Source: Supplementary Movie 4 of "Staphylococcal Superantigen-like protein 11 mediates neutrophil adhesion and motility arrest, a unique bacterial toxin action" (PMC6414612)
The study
The authors add SSL11, a purified secreted protein of the MRSA strain Staphylococcus aureus USA300_FPR3757, to dHL60 cells (human HL60 leukaemia cells differentiated with DMSO into neutrophil-like cells) and test what it does to their behaviour.

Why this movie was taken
It is the SSL11-treated half of a pair; the other movie shows dHL60 cells given fMLP without SSL11. Here cells in a fibronectin-coated plate were incubated with 80 nM SSL11 at 37 °C for 30 min. Then 10 µM fMLP, a chemotactic peptide, was added (the paper says at the edge of the well; which side relative to the frame is not stated) and the cells were filmed on a 37 °C heated stage. Single panel, greyscale DIC, no fluorescent marker. One image every 10 s for 30 min (181 frames). No clock or scale bar is seen in the first and last frames.

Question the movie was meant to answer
How do cells pre-incubated with SSL11 behave after fMLP is added, in shape and in movement?

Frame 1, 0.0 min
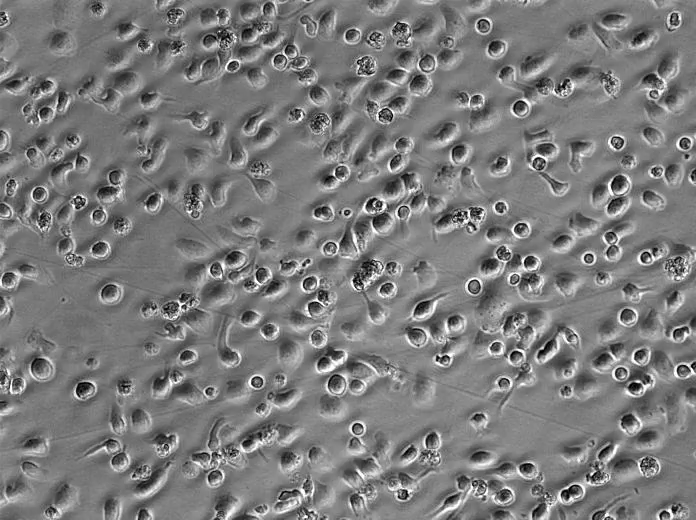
These are dHL60 cells, neutrophil-like and built to crawl. Normally fMLP binds the formyl peptide receptor, a Gi-coupled receptor, and PI3K and Rac signalling drive actin polymerisation into a leading pseudopod, while RhoA and myosin II contract and retract the rear. Integrins grip fibronectin, but each grip must be released for the cell to advance. SSL11 is known from other work to bind sialylated glycans such as sialyl Lewis X, including those on PSGL-1 (PMC5589262). The experiment asks whether cells coated with it for 30 minutes can still polarise and travel when fMLP arrives.

The population is already mixed. Many cells are flattened on the fibronectin, with low-contrast, broad bodies, so they have adhered and spread. Others are round with bright rims, so probably only loosely attached. A minority are stretched: several have a broad body drawn into a thin tail, which could be a crawling cell's uropod or a rear that stays stuck while the body pulls away. Coarsely granular, knobbly cells and clumps are probably dying, as is common in differentiated HL60 cultures. The authors' SSL11-only movie ends on this same field, and there the central spindle and the long-tailed cell left of centre are already tethered, so fMLP did not create those tails. In their control without SSL11, most cells on fibronectin are still round at 30 minutes.

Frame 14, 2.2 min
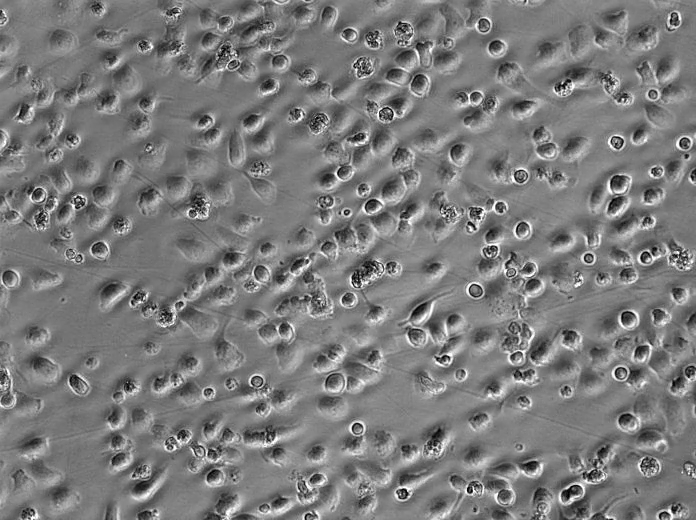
The cells' cortex is very active in these first two minutes, so pre-incubation with SSL11 has not shut down their actin machinery. Several bright-rimmed round cells lose their halo as they flatten or elongate, including isolated ones on the left, which become broad or oval almost in place. The clearest front is left of centre: by 0.7 min the compact head of the long-tailed cell fans out into a broad, ruffling sheet, as Rac-driven actin growth would do. None of this need be a response to fMLP, because the same cells were remodelling and shifting about as much in the authors' SSL11-only recording beforehand.

No rear can be seen to let go. The fanning cell's tail turns paler but stays in place. On the right, a stalk running from a spread cell toward a round one is crossed from about 1.8 min by a small granular cell, which hides it at 2.2 min. The spindle-shaped cell near the centre also stays tethered. Some cells clearly change places, yet no shared direction is evident, and many round or granular cells stay put.

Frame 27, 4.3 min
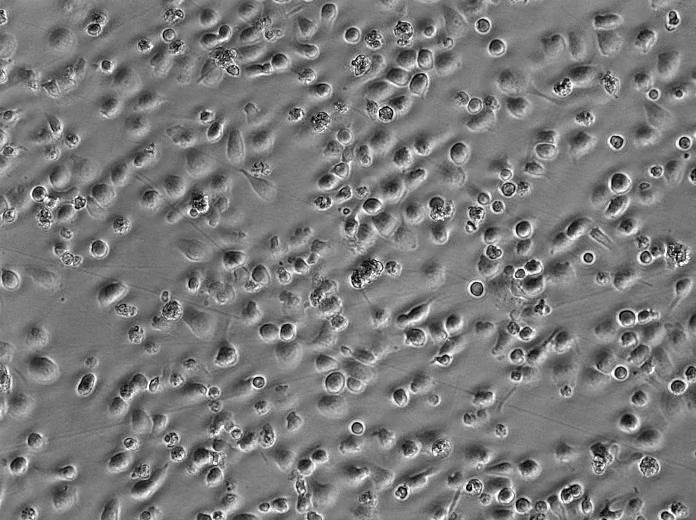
The cells now separate more clearly into those that travel and those whose cortex works without moving them. On the right, the stalk is visible again once the granular cell has crossed it, at 2.3 to 3.3 min, still fixed at the same place. The body then stretches along it and by 4.3 min has gathered at its far end, about two cell diameters back. Myosin II contraction probably pulled the cell onto an adhesion that would not let go. Left of centre, the fan-shaped cell keeps a ragged, ruffling edge until about 3.5 min, then pulls in to a compact, thicker body by 4.3 min, its pale tail still attached. The central spindle cell shortens its long tail late in the interval while its opposite end pushes out.

Meanwhile, several broad, flat neighbours and a touching pair of round cells hardly move, while smaller cells around them shift and regroup by a body length or more. SSL11-treated cells can therefore still crawl, though firm adhesion may be holding some back. Their paths share no clear heading; micromolar fMLP could saturate receptors and hide any gradient.

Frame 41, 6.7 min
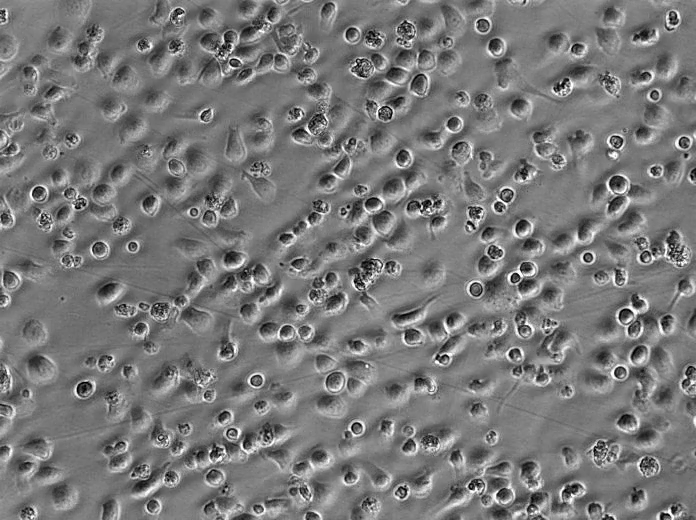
Strongly anchored cells keep contracting without getting away, while loosely held neighbours crawl around them. The cell left of centre rounds further, then narrows over its base by 6.7 min, and its stalk still runs to the same spot it has held since the start. The central spindle cell also still has a long process, and a teardrop-shaped cell near the right edge gathers its body over a thinning tail. Myosin II contraction against adhesions that do not let go would explain all three; integrin, SSL11-dependent or other contacts could be holding them.

Smaller cells meanwhile shift by one or more body lengths. One approaches the stationary round pair and ends beside it as a third member, and others form short files. Bright, loose bodies sweep past between about 5.3 and 6.5 min, so the fluid is moving, yet many round cells stay fixed and the crawlers scatter in different directions, so flow alone does not explain the regrouping. The files could reflect cell-cell adhesion, signalling or chance, and no shared heading is evident.

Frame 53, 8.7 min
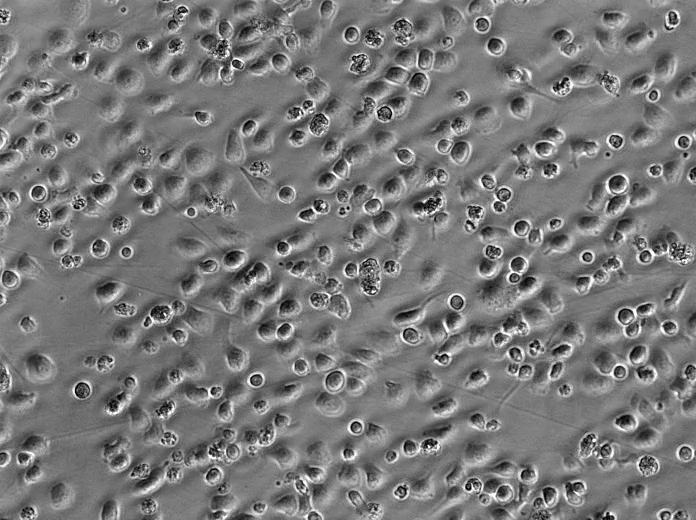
The two behaviours persist, and anchorage now looks stable over minutes while contacts between mobile cells look transient. The central spindle cell keeps its body in place but draws its process into a longer, curved tail, and the left-of-centre cell broadens again while still joined to its stalk. Near the right edge, the teardrop cell's rounded body collapses into a spindle over its tail, as if contraction pulled it back toward its anchor. Protrusion and myosin II tension therefore probably continue, but these contacts are not released.

Smaller cells, by contrast, still rearrange within a minute or two. The third member leaves the round pair and one of the short files breaks up, so weak or chance contact now seems likelier than lasting cell-cell adhesion. Beside the spindle cell, a smooth round cell shifts by about its own diameter without visibly polarising, perhaps passively while loosely attached, since round neighbours stay put. No shared heading has emerged.

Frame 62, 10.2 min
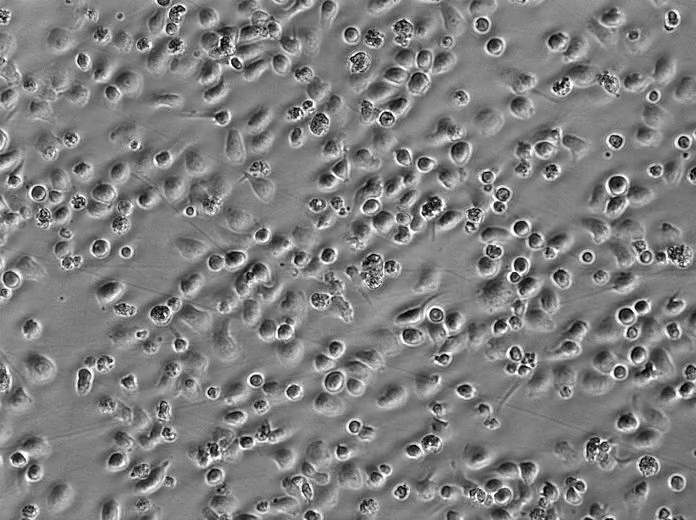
The clearest event is a cell that reverses on a fixed track. Near the right edge, the teardrop cell that had collapsed into a spindle flows on to the site of its old anchor by about 9.0 min, and now trails a short tail pointing back to where its body used to be. It has come about two cell diameters from its outermost position. Myosin II contraction against an adhesion that held would carry the body there, and the former front then becomes the stuck end. Above and to the left of the centre, a small cell does the opposite: it advances about a body diameter and draws a long, thin tail out behind it, so actin-driven advance is probably working while adhesions at the back fail to release. The central spindle cell shortens its process without leaving.

The smooth round cell beside the spindle cell keeps gliding, unpolarised, until it touches that cell's flank. Distant round cells stay put, so a local pull by an attached cell seems possible. Small cells on the right still form brief files and disperse within a minute, with no common heading.

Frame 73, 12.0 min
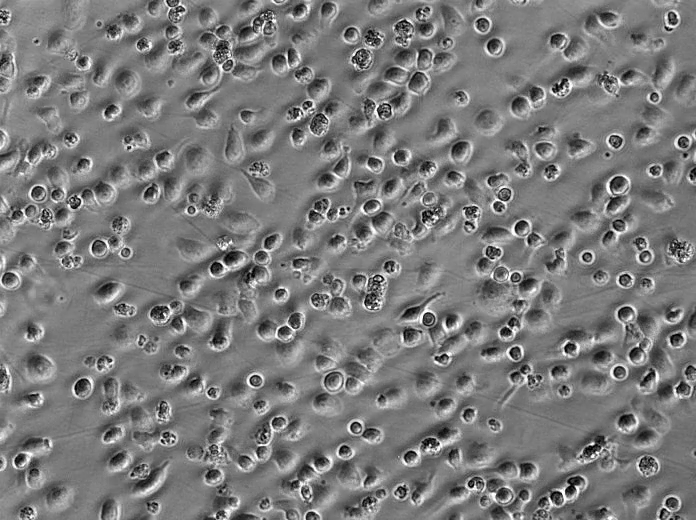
The long-tailed cell above and left of centre falls back along its tail instead of breaking free. The tail holds to about 11.0 min; then the body flattens along its line and by 11.5 min lies about a body length nearer the anchor. By 12.0 min it is spreading again beside the same line, with a short remnant of tail. Contraction against a surviving adhesion would explain this better than clean release. Near the right edge, by contrast, the reversed teardrop cell has lost its tail by about 11.0 min, so detachment there is delayed rather than abolished. The left-of-centre cell keeps its stalk while its body draws up along it, and the central spindle cell redraws a thicker, longer process from the same place.

The smooth round cell slides slightly over the spindle cell, then stops from about 10.8 min, as expected if contact and not its own motility was moving it. To the right of these, another round cell swings about a diameter around a smaller fixed neighbour without polarising, perhaps tugged or pushed by cells crawling past. Close to the right edge, a ragged, ruffling cell works between two immobile round cells. Mobile and anchored cells thus coexist, still without a common heading.

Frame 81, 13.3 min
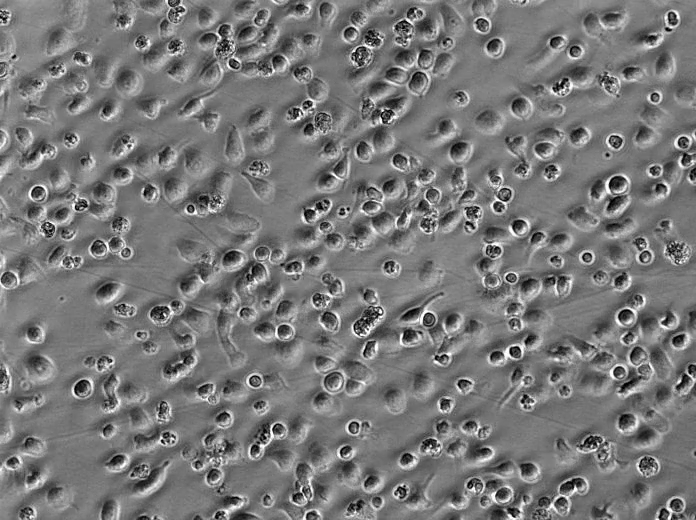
Anchored cells now stretch out again along old attachments. Left of centre, the stalked cell stays compact until about 12.7 min, then flattens into a long strip by 13.2 min, running from its old anchor along the track its body used before. Right of centre, a small crawling cell next to a fixed round one rounds up its body and keeps the thin process it already trailed at 12.0 min. Actin-driven advance or myosin II tension is probably stretching both against adhesions that have not detached. The spindle cell and its round neighbour barely change, so that anchor remains stable.

Near them, a stack of granular, probably dying cells shifts and tilts as one unit, with no polarised front of its own. Crawling cells beside it may be pushing or dragging it, since many round neighbours stay put. Small cells farther right line up in a file by about 12.5 min, then the file loosens. These cells remain motile, but their contacts are still brief and they share no evident heading.

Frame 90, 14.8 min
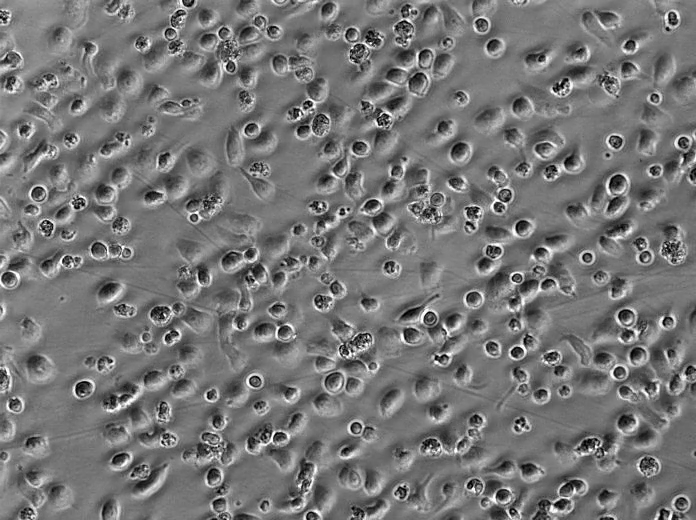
Attached rears now follow different courses in neighbouring cells. Right of centre, the small tailed cell slides back until, by about 14.5 min, its body lies near the tip of its own tail with only a short remnant left. Between fixed round cells on the right, a cell stretched into a strip by 13.7 min seems to have gathered into a compact body by 14.3 min, so contraction can still end a stretch quickly. Beside the large empty patch, a cell that lay along a straight tail present since the start leaves it thinned to a strand by 14.8 min, and a neighbour draws out a fine curved tail from about 13.7 min with little net advance. The central spindle cell and the strip left of centre hardly change.

Two touching ragged cells part: one contracts into a knobbly ball, the other persists as a curved, flat strip. The ball may be strongly contracted or dying.

The smooth round cell that had swung round its small neighbour now glides about one and a half diameters toward the spindle cell without polarising, roughly the route an earlier round cell took. Two cells on one path suggests slow fluid flow or passive transport. The granular stack swings toward horizontal as a ragged cell emerges against its end. No shared heading is evident among crawlers.

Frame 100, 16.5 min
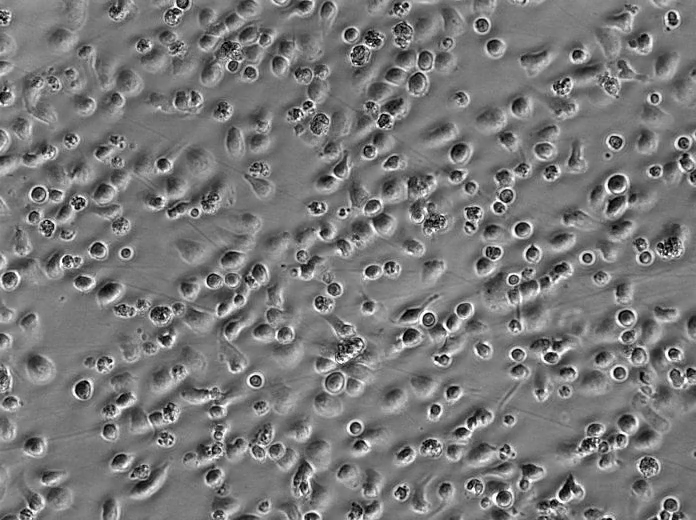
Cells still crawl past and over one another while rears stay stuck. On the right, a file has assembled beside the widely spread, grainy cell by 15.7 min and still holds at 16.5 min, longer than most earlier files, so some contacts may last more than a minute. There, a cell has stretched into a thin, straight strand ending at a small round cell that stays put. Myosin II tension against an unreleased adhesion would explain this, though an adhesive link to that cell could too.

The neighbouring fine curved tail, the straight tail beside the empty patch and the central spindle's process also persist. Left of centre, the stalked cell shortens its strip, bunches into a ragged body by 15.8 min, then spreads onward by 16.5 min with its track faint behind it. Contraction and protrusion still alternate on one attachment.

The knobbly ball appears to elongate again by about 15.7 min, so if it is the same cell, contraction now seems likelier than death. Its former partner, the curved strip, fades from about 15.3 min, probably by spreading thinner. The second gliding round cell comes to rest against a spread cell near the spindle by about 15.7 min. No shared heading is evident among the crawlers.

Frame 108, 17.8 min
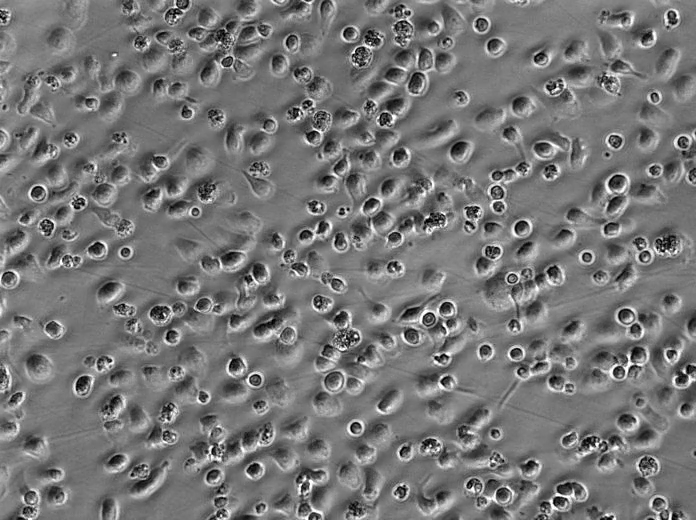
Most tethers now seen are old ones that bodies keep working against. Below and to the right of the central spindle, the cell with the fine tail compacts, and its tail, held since about 13.7 min, is still drawn out at 17.8 min. Left of centre, the stalked cell moves to the end of its track and rounds up by 17.5 min, leaving only a faint curved thread behind. A small cell higher on the right trails a process that ends at a granular neighbour, and a cell just left of the spindle draws out a straight tail by about 17.2 min. Myosin II is probably pulling each cell body together while adhesions at the rear stay engaged. The strand reaching the small fixed round cell, the straight tail nearby and the spindle's process all persist.

The file beside the grainy spread cell breaks up from about 16.7 min as its outer cells move off and regroup, so even that longer contact was temporary. Ragged cells below it flatten to faint outlines, then return to compact shapes, which fits cycles of spreading and contraction. The granular stack tilts upright, then becomes compact again as the ragged cell at its end is replaced by a rounder one. No shared heading is evident.

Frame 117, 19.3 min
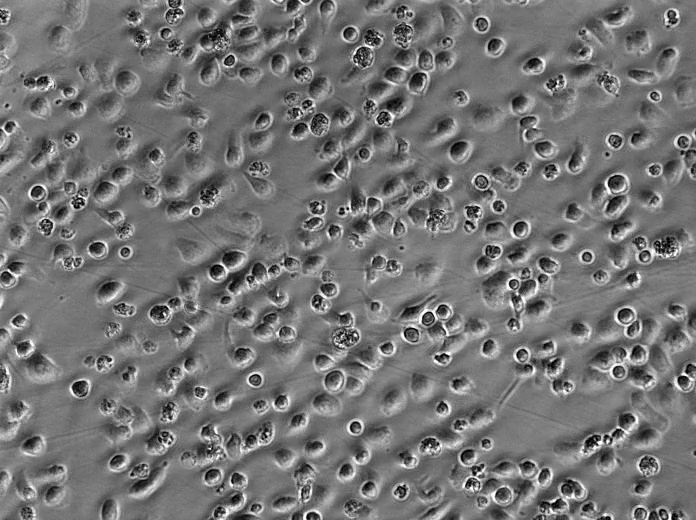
Several stretched cells now fall back toward their anchors rather than breaking free. Below and to the right of the spindle, the fine-tailed cell loses its tail by about 18.8 min as its body shifts toward the tail's tip, so losing a tail need not mean the rear detached. Left of centre, the stalked cell hangs on a thin, curved thread until about 19.0 min, then draws back along it by more than a cell diameter by 19.3 min. Beside the grainy spread cell, a compact body gathers higher on the strand from about 18.5 min and shortens it, but strand still separates it from the small fixed round cell. All three fit myosin II contraction pulling the body toward an adhesion that would not release.

The straight tail beside the empty patch shows no such recoil, and the spindle keeps its process. Ragged cells near the straight tail spread into thin, irregular outlines, then compact again by 19.3 min, so their cortex remains active. Crawling continues with no evident shared heading.

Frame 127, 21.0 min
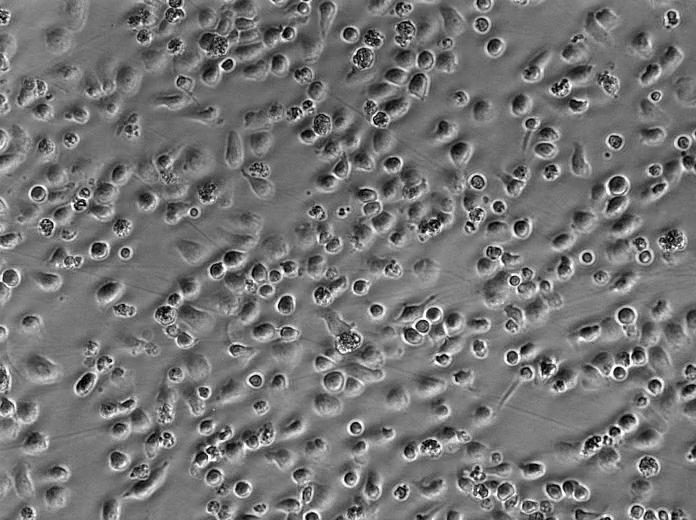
One long-held tether now ends with the cell pulled onto its own anchor. Beside the grainy spread cell, the strand to the small fixed round cell holds under a rounded body until about 20.3 min. The body then flattens, slides down the strand and by 21.0 min lies against the fixed cell, with no bare strand left. Myosin II contraction against an adhesion that held would explain this better than release at the rear.

Other tethers persist: the straight tail beside the empty patch, the spindle's process and the curved tail of the left-of-centre cell, whose body lengthens and then compacts. The small cell higher on the right keeps the process it has trailed for several minutes, and a cell near the top edge keeps a long rear. Between fixed round cells on the right, another cell elongates, flattens into a ragged outline by about 20.2 min, then compacts with little net travel. Actin-driven spreading and myosin II contraction thus probably still alternate.

A short file beside the grainy cell forms by about 20.7 min and has loosened by 21.0 min. No shared heading is evident.

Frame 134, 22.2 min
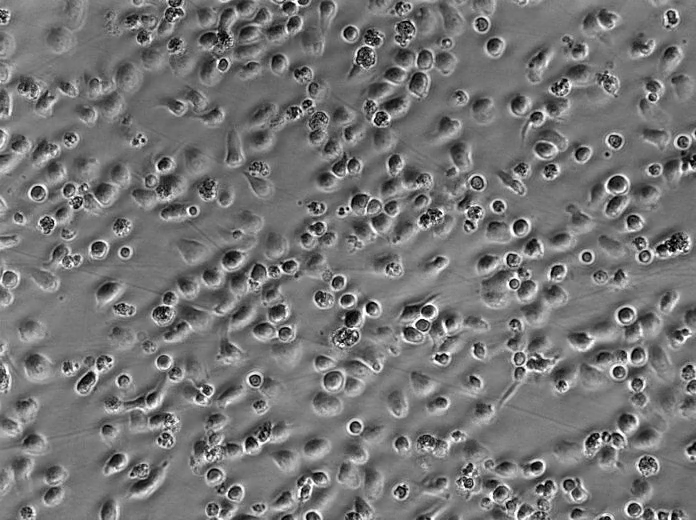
Actin-driven fronts keep working while rears stay pinned. Below and left of centre, the stalked cell spreads its far end into a broad, ragged fan, joined by a long stalk to the anchor region it has used from the start. Protrusion at one end and failed release at the other would explain this better than a weak motor. Farther left and below, another cell is drawn into a thin, bent strand by about 22.0 min, so new tethers still form.

Beside the grainy spread cell, the body that had recoiled onto the small fixed round cell wraps past it and by about 21.5 min lies on its far side, then moves on. If it is one cell, recoil can end in a cell passing its anchor and resuming travel.

The straight tail beside the large empty patch persists, as do the central spindle and the tailed small cell on the right. The ragged cell beside that straight tail stretches into a strip by 21.8 min, then partly gathers again. A smooth round neighbour jumps about half its width in the last frame, probably nudged by contact.

At the granular stack, a compact cell replaces the flattened ragged one; it may be the same cell contracting, or a newcomer. No shared heading is evident.

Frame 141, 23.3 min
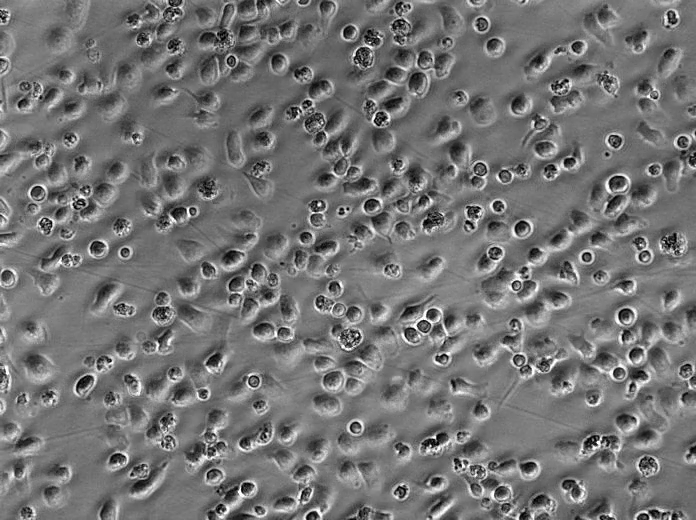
Long-held tails thin as the cells contract, but none is seen to come free. Below and left of centre, the fan-shaped cell keeps its broad front until about 22.5 min, then gathers into a compact, bright-rimmed body by 23.0 min. It moves only a fraction of its length, and its thick stalk is reduced to a faint thread near the old anchor. Myosin II probably pulled the cell body together while some adhesions held, leaving a retraction fibre that could still tether it. The straight tail beside the large empty patch also thins to a fine strand, still joining the round body at its upper end to the same spot.

Farther left and below, the bent strand thickens into a spindle by 22.7 min, then can no longer be followed. Meanwhile a cell at upper left draws out a new thin tail.

Left of centre, small cells gather around a granular cell by 23.0 min and are still there at 23.3 min. Local attraction, adhesion or chance could explain that cluster. No shared heading is evident.

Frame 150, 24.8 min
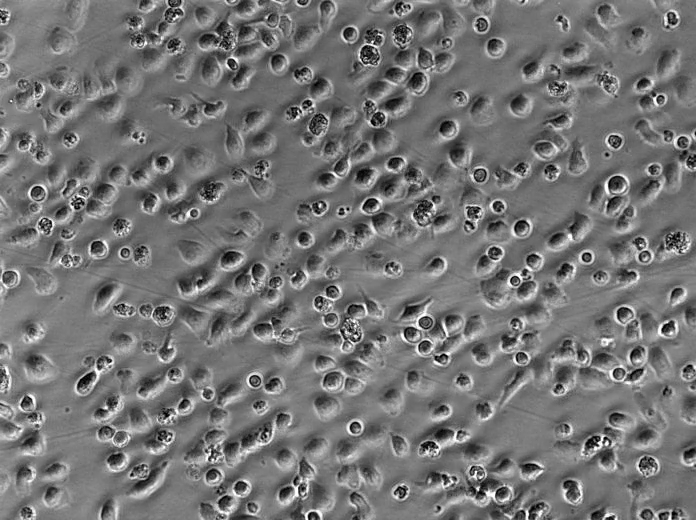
Tethered bodies are now pulled back along their own tails. Beside the large empty patch, the thin strand thickens from about 23.7 min while the round body at its upper end shrinks. By 24.7 min the cell is a long wedge lying along the old tail, tapering toward the anchor. Myosin II contraction probably drew cytoplasm toward an adhesion that held. Below and left of centre, the compacted cell's thread likewise thickens into a stalk by 24.0 min. In the next 50 seconds the body runs back along it by nearly two cell diameters, leaving fine fibres at its former front before it flattens near the old anchor. The far end let go while the anchor held, a clear recoil.

The central spindle holds while its round neighbours shift. Near the right-hand wedge, a ragged cell stretches into a strip at 24.3 min and bunches up by 24.7 min, so actin-driven extension and contraction still alternate. Small cells keep regrouping with no evident shared heading.

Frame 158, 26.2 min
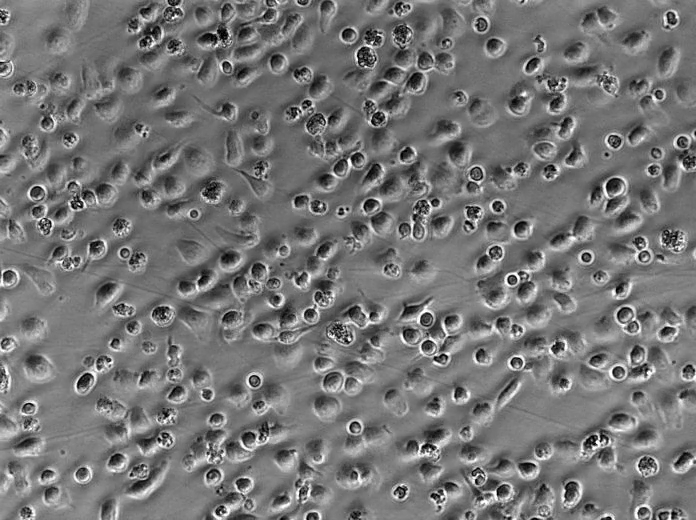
The tether beside the large empty patch still holds while its owner contracts. The long wedge shortens and thickens into a spindle by 26.2 min, without leaving the line of its old tail. Myosin II probably gathers cytoplasm along that axis, but polarity is not restored into travel. At upper left, the cell with the new tail stretches, then gathers into a compact body by 26.2 min farther from its anchor, so the tail is drawn out straight and rear release is still lagging there.

Near the centre, another cell draws a strand toward the granular clump, which turns and shifts slightly toward it. The strand could be pulling the clump, although other neighbours also touch it. Ragged cells beside the grainy spread cell still extend, compact and change places within tens of seconds.

A bright, probably floating body sweeps past attached cells between about 24.7 and 25.0 min, covering several cell diameters every 10 seconds. It heads roughly the way two smooth round cells slid earlier, so flow could have moved those, and could move other loosely held cells. The attached crawlers show no shared heading.

